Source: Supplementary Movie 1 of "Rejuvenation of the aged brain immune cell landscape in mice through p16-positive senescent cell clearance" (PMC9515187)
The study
The authors study senescent cells and inflammation in the aged mouse brain. In one culture experiment they make primary mouse brain myeloid cells (mainly microglia) senescent with 10 Gy X-rays, collect the serum-free medium these cells condition, and test it on immune cells from outside the brain.

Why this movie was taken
It is the representative recording of the microfluidic migration assay. Spleen cells (mixed immune cells) from GFP mice (green) are loaded in an entry chamber joined by 10-micron grooves to the central imaging field, the only part shown. Medium from irradiated, senescent cells is in the right side chamber; medium from sham-irradiated control cells is in the left. Coloured lines are software tracks of individual cells, with a time colour bar. IncuCyte live imaging, 4x objective, one image every 3 min, 12 h planned; the printed clock runs from 0 to 11 h 21 min. Scale bar 300 µm. The text does not say which frame edge faces the entry chamber.

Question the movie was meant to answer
How do the spleen cells move in the central field over time, and does their movement favour either side?

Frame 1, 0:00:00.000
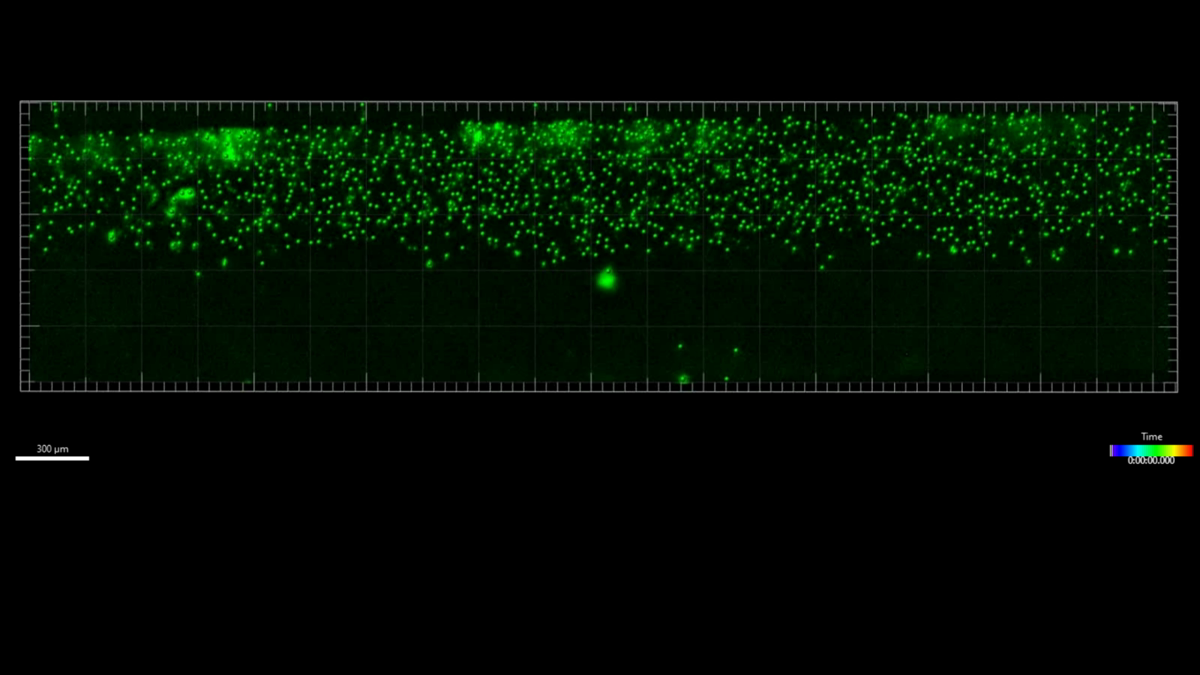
The GFP spleen cells are a mix, mostly lymphocytes with fewer monocytes, macrophages, dendritic cells and neutrophils, so they should differ in motility and in the chemokine receptors they carry. Such leukocytes crawl by pushing actin-rich protrusions forward and contracting the rear with myosin. When receptors on one side bind more chemokine, protrusion is biased that way (chemotaxis); a uniform stimulus only makes cells move more (chemokinesis). Senescent cells commonly secrete chemokines and cytokines, the senescence-associated secretory phenotype. Here, factors from irradiated microglia-rich cultures should diffuse in from the right and control medium from the left, so attraction would appear as net rightward displacement, beyond random wandering or spreading away from the entry side.

At time zero, roughly a thousand marked cells already occupy a band about half a millimetre deep along one long edge, probably the entry side. The opposite half is almost empty apart from a few scattered cells. The band spans left to right without an obvious bias, a useful baseline: loading and entry, not attraction, probably set this pattern. Bright, hazy patches within it are probably clumped or out-of-focus cells. No tracks exist yet, and each cell is drawn over by a uniform round tracking marker, so polarity cannot be judged.

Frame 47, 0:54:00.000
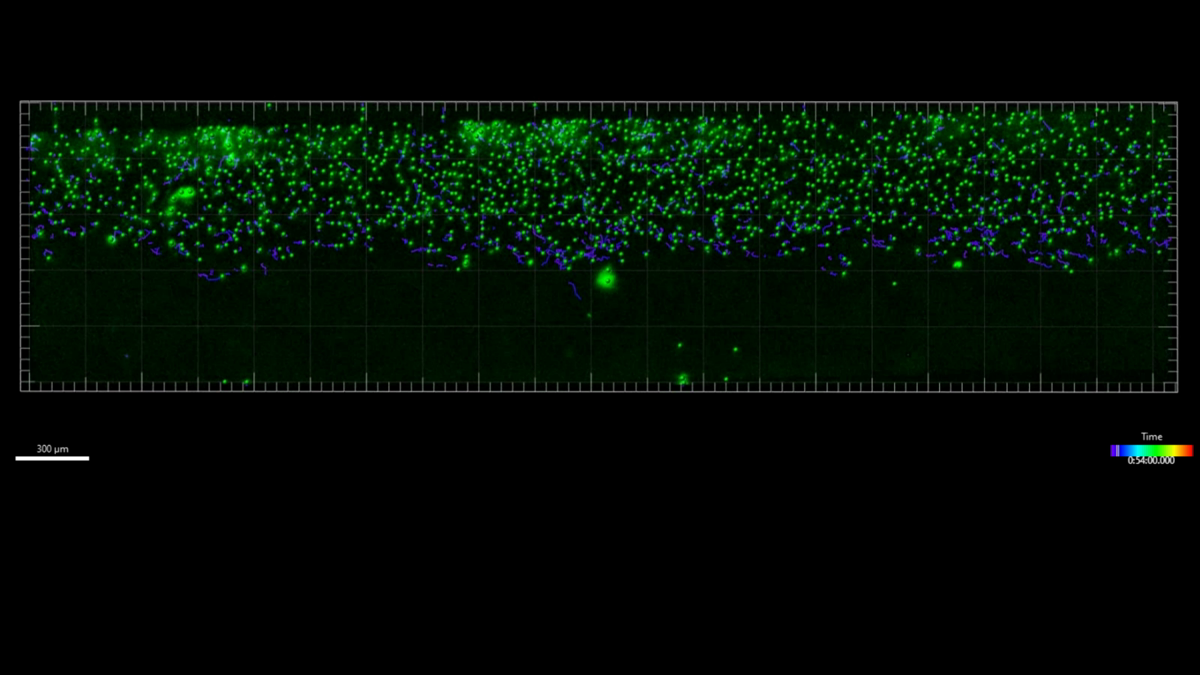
Margin spleen cells begin to crawl within the first hour, and most of those that move go toward the senescent-medium side. Of 84 margin cells that can be followed throughout, nearly half travel more than 25 µm, almost all of them rightward, including cells in the control-medium third. Cells deeper in show no net displacement, and the empty half stays nearly empty. Crowding may restrain the interior, or its cells may be resting lymphocytes, whereas cells at the edge have free space.

The pace fits active crawling: one cell leaving the band covers about 160 µm in 27 min, roughly 6 µm/min. The large bright clump and several other cells stay put. Yet some motion is shared. At 0:27 many outer cells in both halves slip back toward the control medium in a single step while the interior hardly moves, and at 0:48 the outer cells shift rightward together. Brief fluid pushes on loosely attached cells could do this, so a weak current is not excluded.

A chemokine-sized protein would probably diffuse only about 1 mm in an hour, so unless factors entered earlier or by flow, the gradient may not yet span this nearly 5-mm field. Rightward bias this early in the far half is therefore not easily explained by diffusion alone.

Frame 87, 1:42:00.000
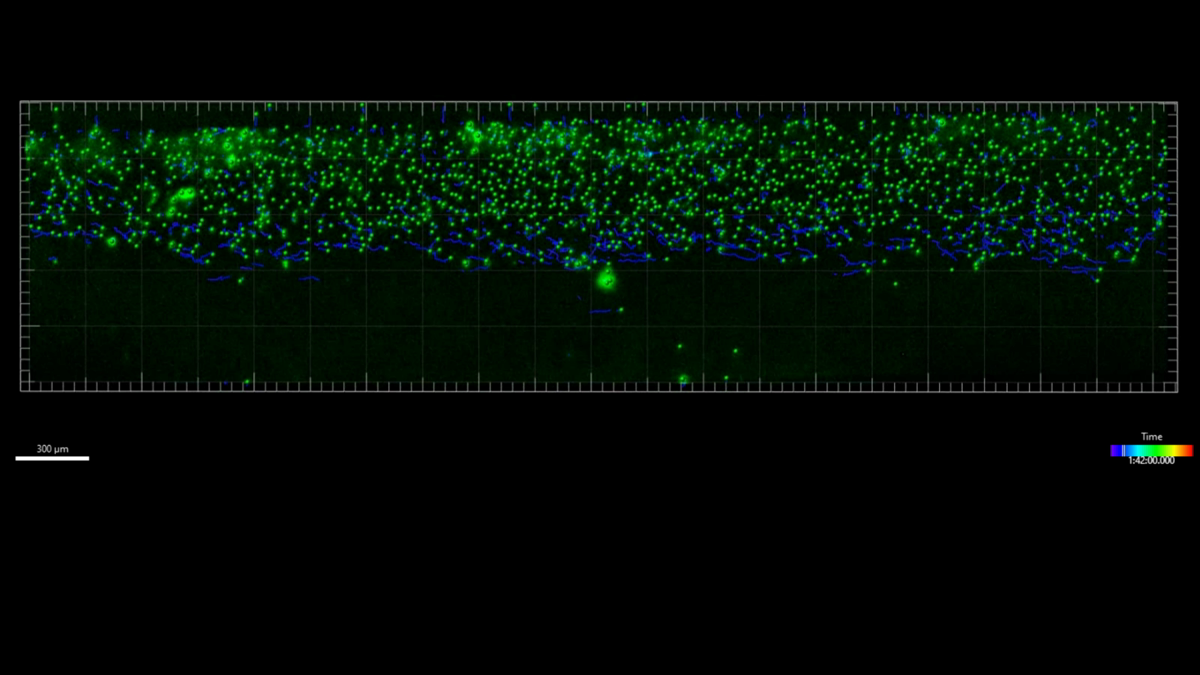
Directed migration is now widespread along the margin, and nearly every cell that moves goes toward the senescent-medium side. Of 93 margin cells followed since the last note, 56 gain more than 25 µm, all of them rightward, and the margin as a whole advances about 1 µm/min. Short tangled tracks have become longer paths, mostly parallel to the band's edge. One well-separated cell left of centre advances about 150 µm rightward in 48 min, with pauses and a small back-step; another, below the large clump, moves about 130 µm rightward. The empty half remains nearly empty, so simple spreading into free space does not explain this.

That pattern fits chemotaxis, with receptor signalling probably keeping protrusions on the right-facing side. Neighbouring cells pause and advance independently, and nearly half the fast ones step back at least once, which favours crawling. Still, motion that is so uniform in direction and grows toward the open edge is also what a weak current over loosely attached cells could give, and stuck clumps would not reveal it. Interior cells still show no net movement, so the responders are margin cells, perhaps because crowding holds the rest. The control-medium third moves almost as much as the others, so whatever cue acts already reaches that far; the gradient itself is not visible.

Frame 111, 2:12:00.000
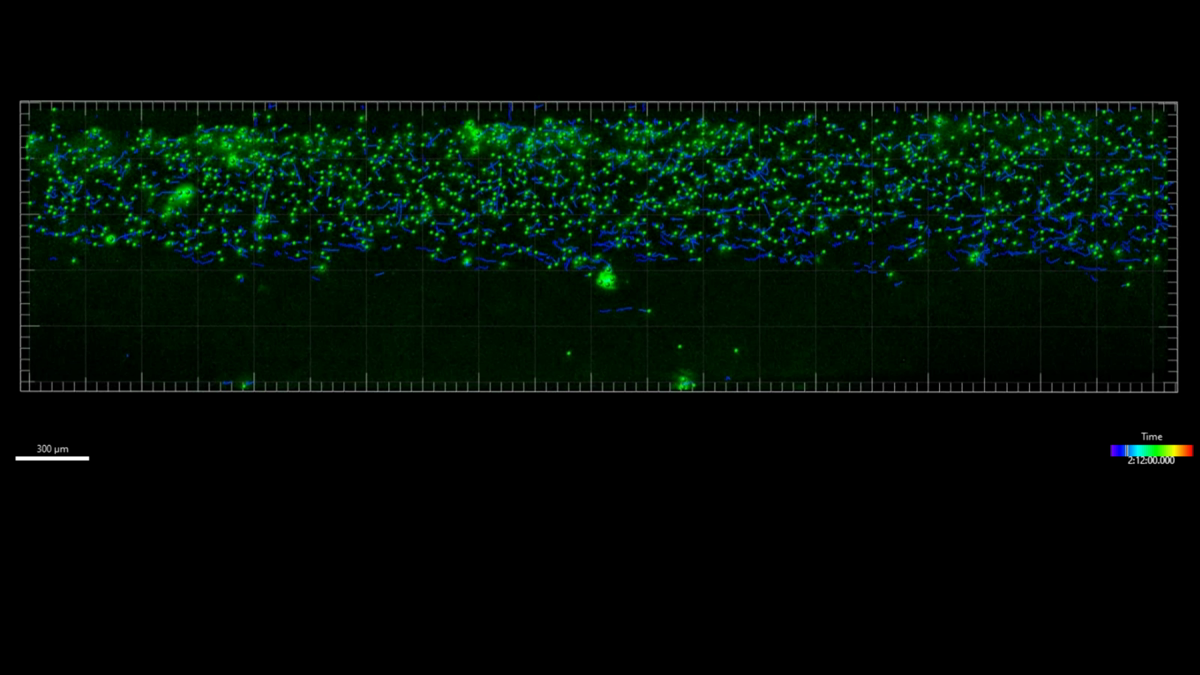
The margin cells keep crawling toward the senescent medium, while the interior, despite its many new tracks, is not migrating. About half the margin cells that can be followed gain more than 25 µm in this half hour, all of them rightward. Most short interior tracks appear together at 1:54–2:03, when the whole field blurs, jumps about 40 µm along its length and returns. After allowing for that jump, interior cells show no net displacement and no preferred direction. The band's interior therefore stays unresponsive, perhaps through crowding or because those cells are resting.

Direction is clearest in isolated cells. The one below the large clump continues rightward by about 110–120 µm in 30 min (roughly 4 µm/min), while one near the control-medium side moves about 75 µm rightward and then pauses. Both travel toward the senescent medium without crowding from neighbours, so they do not need to be pushed. The large clumps return to their places after the jump. Chemotaxis fits best, though a firmly stuck clump cannot show whether a weak current passes over the loose cells. The opposite half remains sparse.

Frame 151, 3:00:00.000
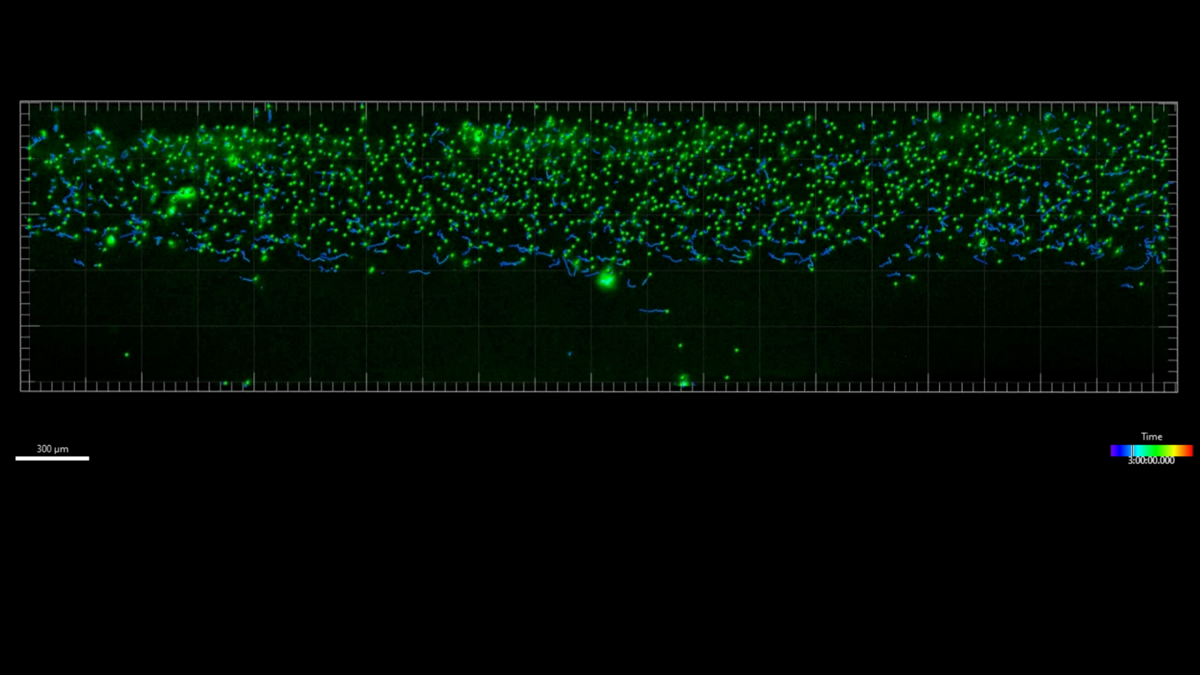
Margin cells still crawl mostly toward the senescent-medium side, but the wave of migration is easing and the interior stays quiet. By this half hour only a little over a third of followed margin cells gain more than 20 µm, down from about two thirds at 1:30–2:00, although nearly all movers still go rightward. Many short interior tracks are gone by 3:00, about an hour after the field jumped. The remaining interior jitter is mostly the band's image stretching and shrinking along its length between images, which displaces cells near the two ends and not those in the middle.

The outer rows also fill: the band's edge now lies about 40 µm farther out than at 2:00 and holds many more marked cells. Followed cells barely move outward, and the total marked number rises about equally, so many probably settled or came into focus.

Isolated cells move in bouts. The one near the control-medium side resumes, moving about 100 µm rightward in 48 min, half of it between 2:36 and 2:45. The one below the large clump gains about 75 µm by 2:45, then stops. Such independent pauses favour protrusion and adhesion cycles over pure transport by flow. The cells have not piled up on the right.

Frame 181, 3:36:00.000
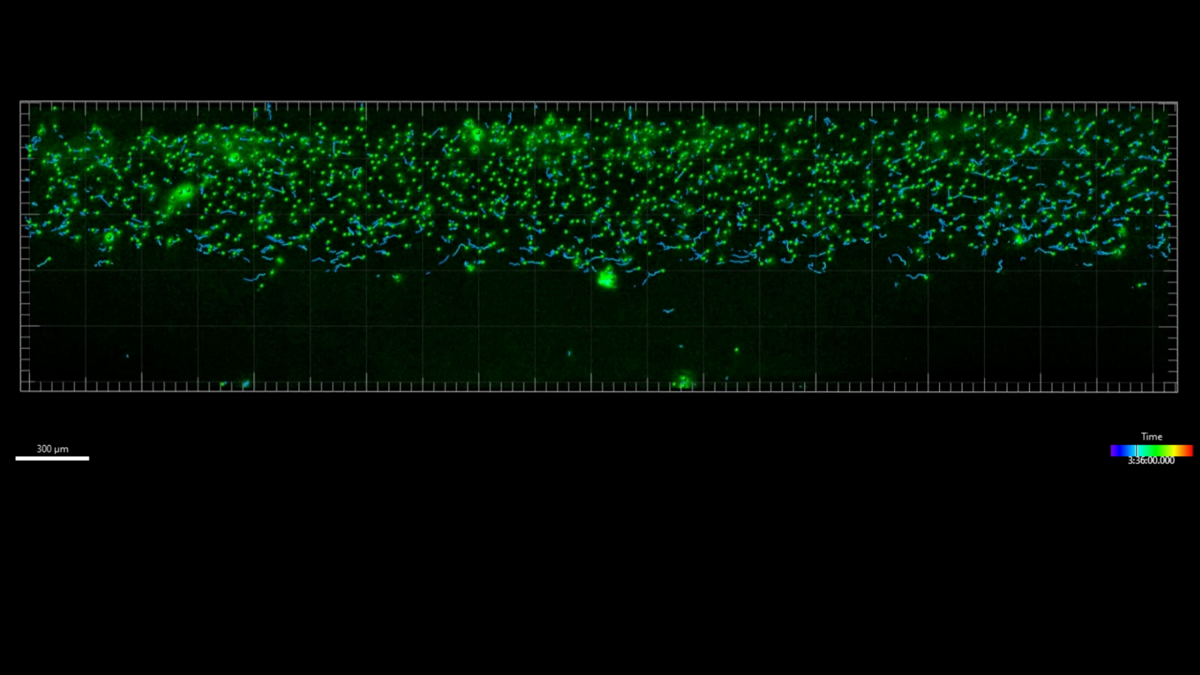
Directed migration keeps fading, and no interior recruitment accompanies it. Only about a quarter of the margin cells that can be followed gain more than 25 µm in this interval, though nearly all of those still go toward the senescent medium. The lengthening tracks inside the band, conspicuous in its right third and scarce in the centre, do not record migration. The band's image stretches and shrinks along its length from one image to the next, by several micrometres near each end and hardly at all in the middle, so cells there jitter back and forth and neighbours' tracks align. Net displacement of interior cells stays near zero in every third.

Individual margin responses remain mixed. A margin cell left of centre advances about 100 µm rightward in 30 min (roughly 3 µm/min), then pauses. Near the right end, one isolated cell slips back by about 15 µm, while another heads away from the band, so any cue biases rather than dictates direction, or only some cells carry responsive receptors. The isolated cell below the large clump stays put until its marker disappears; dimming, detachment or lost tracking could explain that. The waning could mean a flattening gradient, receptor desensitisation, or a current dying away. No accumulation on the right is evident.

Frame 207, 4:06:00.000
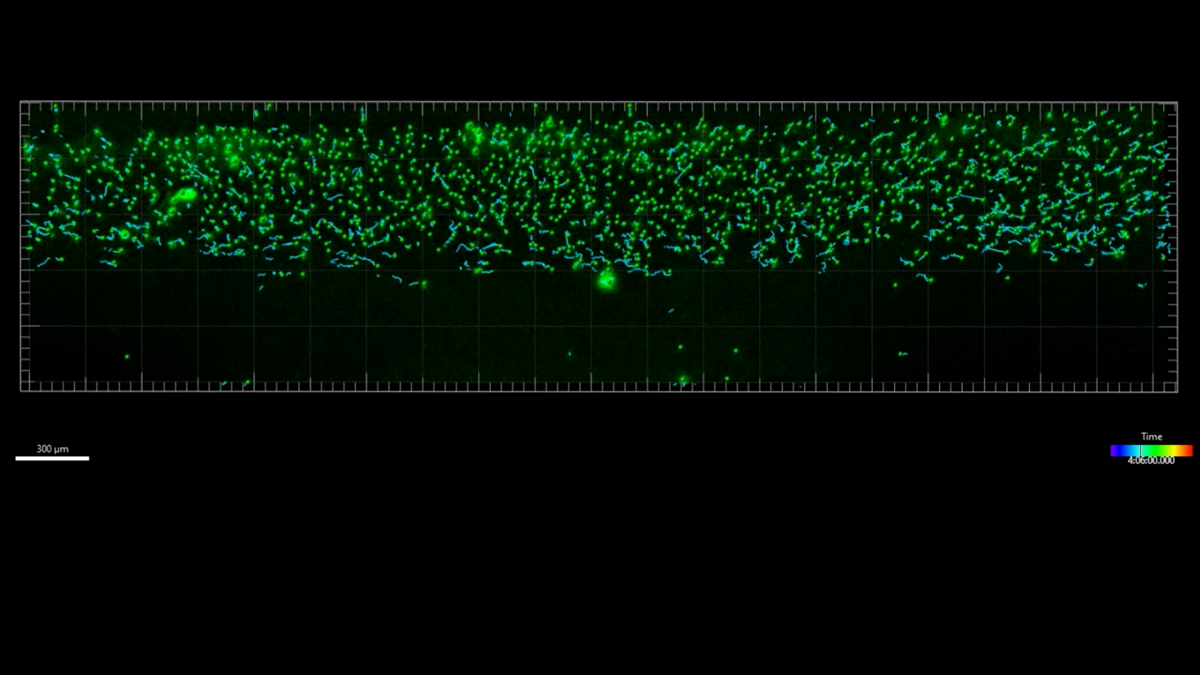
Spleen-cell migration is now weak even at the margin, and the dense tracks near the senescent-medium side are not a local response. Only about one margin cell in six moves more than 25 µm in this half hour, and most of those still go rightward. Interior cells in the right third show almost no net displacement, like those elsewhere, so stronger signalling close to the source is not supported. Their tracks build up because the band's image keeps stretching and shrinking near its ends between images, including 3:36–3:57. Long straight segments that appear at once and then stop are probably swapped cell identities in the crowd.

Isolated cells are safer evidence. One left of centre, just outside the band, barely moves until 3:45, then crawls on to gain about 105 µm rightward by 4:06. Two outlying cells near the right end stay essentially put while a few neighbours migrate, which points to unequal responsiveness or adhesion. That a single cell can start late and move fast as the others quieten fits self-driven crawling better than a shared current. The opposite half remains sparse, and no pile-up on the right is evident.

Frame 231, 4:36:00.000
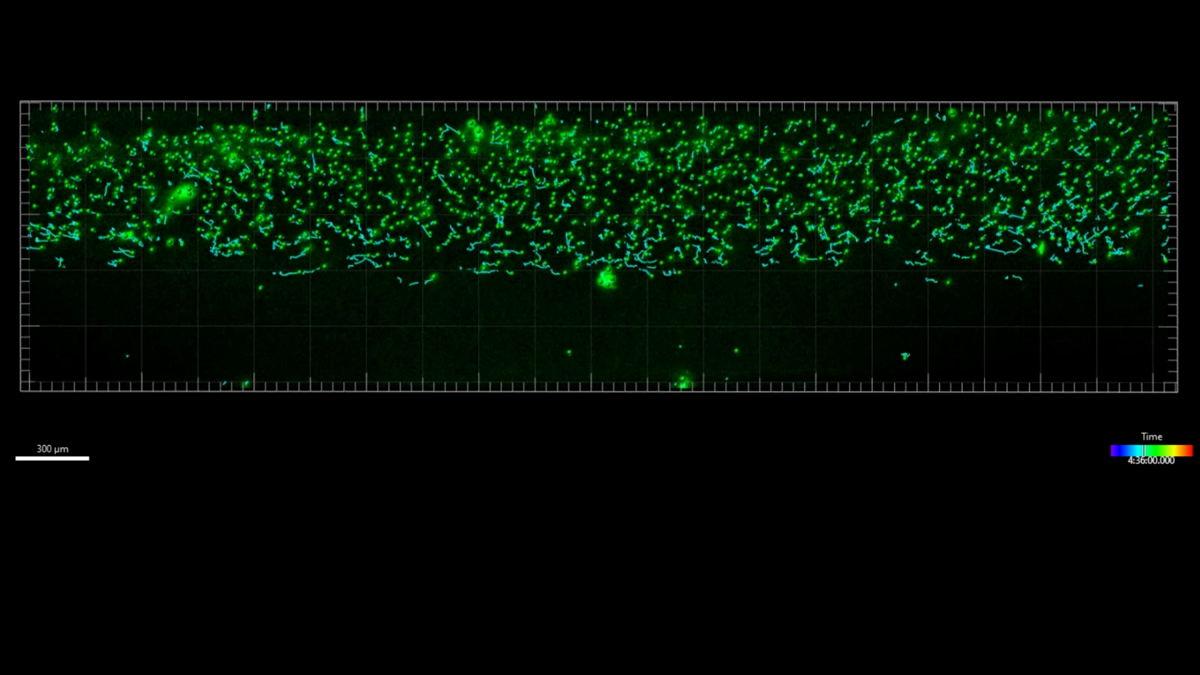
Only a small motile subset of spleen cells at the open margin still crawls, mostly toward the senescent-medium side. About one margin cell in eight moves more than 20 µm in half an hour, against nearly two thirds at the peak. Near the control medium, tracks thicken after about 4:21, but just one or two of some twenty-five margin cells there gain more than 20 µm; repeated stretching of the image at that end inflates the rest. That end is therefore not newly recruited; its cells were more active in the first two hours.

Isolated cells give cleaner evidence. One left of centre gains about 90 µm rightward in 30 min (roughly 3 µm/min). Its neighbour pauses until about 4:21, then advances about 40 µm, while an outlier in the right half moves about 70–80 µm. Such persistent runs among still neighbours suggest cells that differ in receptors, adhesion or polarity. Two others near the right end and the scattered cells in the opposite half stay put, but firmly attached cells would do so even in a weak current. The band neither spreads into the empty half nor visibly thickens on the right, so directed paths have not become accumulation.

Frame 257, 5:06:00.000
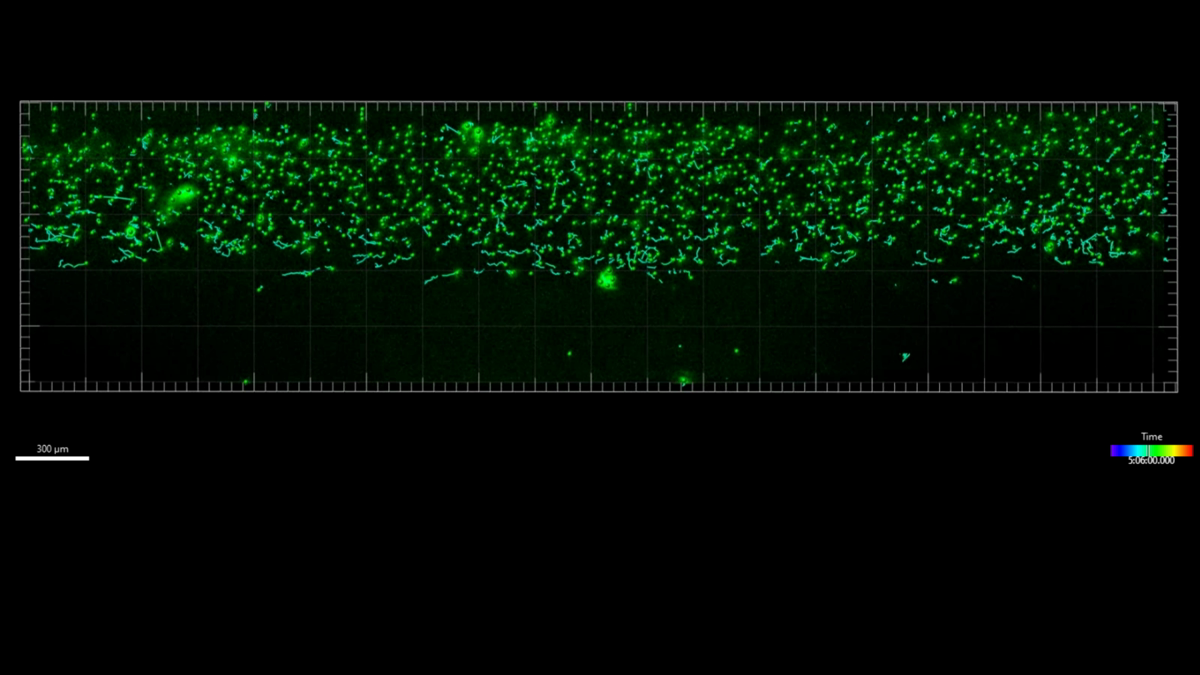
A few spleen cells at the open margin keep crawling toward the senescent-medium side, while most margin cells and nearly all interior cells stay where they are. Roughly one margin cell in seven moves more than 20 µm in half an hour, almost always rightward. Tracks inside the right third thin after about 4:45 as old segments expire and the image steadies, and the cells beneath them were hardly moving.

The clearest new response is at the control-medium end. A margin cell that had been wandering in place polarises and moves about 80–100 µm rightward in 30 min (roughly 3 µm/min). An isolated cell left of centre gains about 100 µm and its neighbour about 40 µm, whereas another nearby stays put. Such persistence probably reflects a stabilised actin-rich front in responsive cells, consistent with chemotaxis. Nearby, a straight interior path of about 140 µm appears within 6 min, too abrupt to trust as crawling. No accumulation on the right is evident.

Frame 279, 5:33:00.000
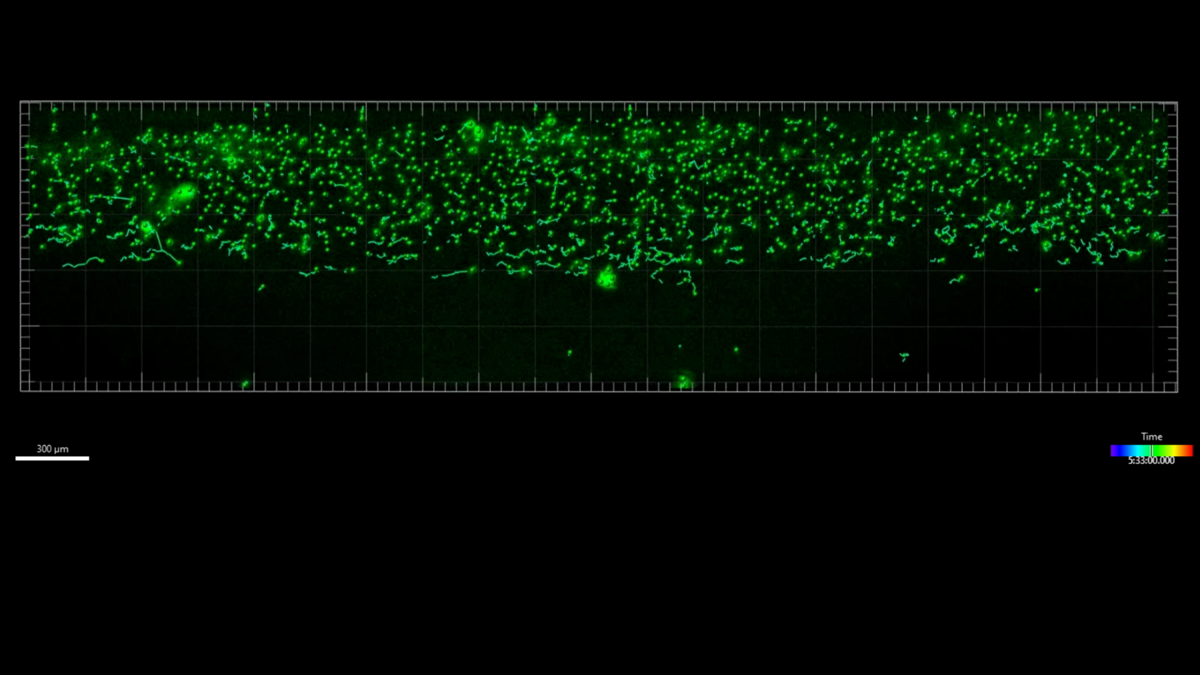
Margin spleen cells near the control-medium end keep polarising and crawling toward the senescent medium, so the directional response persists far from the factor source. The previously wandering cell adds about 65–70 µm rightward in 27 min (roughly 2.5 µm/min), with its largest advance at 5:15–5:21. A nearby cell takes a diagonal course, about 90 µm rightward and outward to the band's open edge, although crossing tracks there make its earlier history uncertain. Two well-separated cells left of centre each gain roughly 65–75 µm.

This unequal, stop-and-go progress fits a shallow attractant bias acting on ordinary crawling. One cell near the large clump at the band's edge instead moves outward, while the opposite-half cells remain essentially stationary, so cells' responses still differ.

Many short interior tracks disappear after 5:27, probably as old segments expire rather than because cells suddenly arrest. The suspicious straight path does not lengthen, strengthening doubt that it recorded sustained crawling. No accumulation on the right is evident.

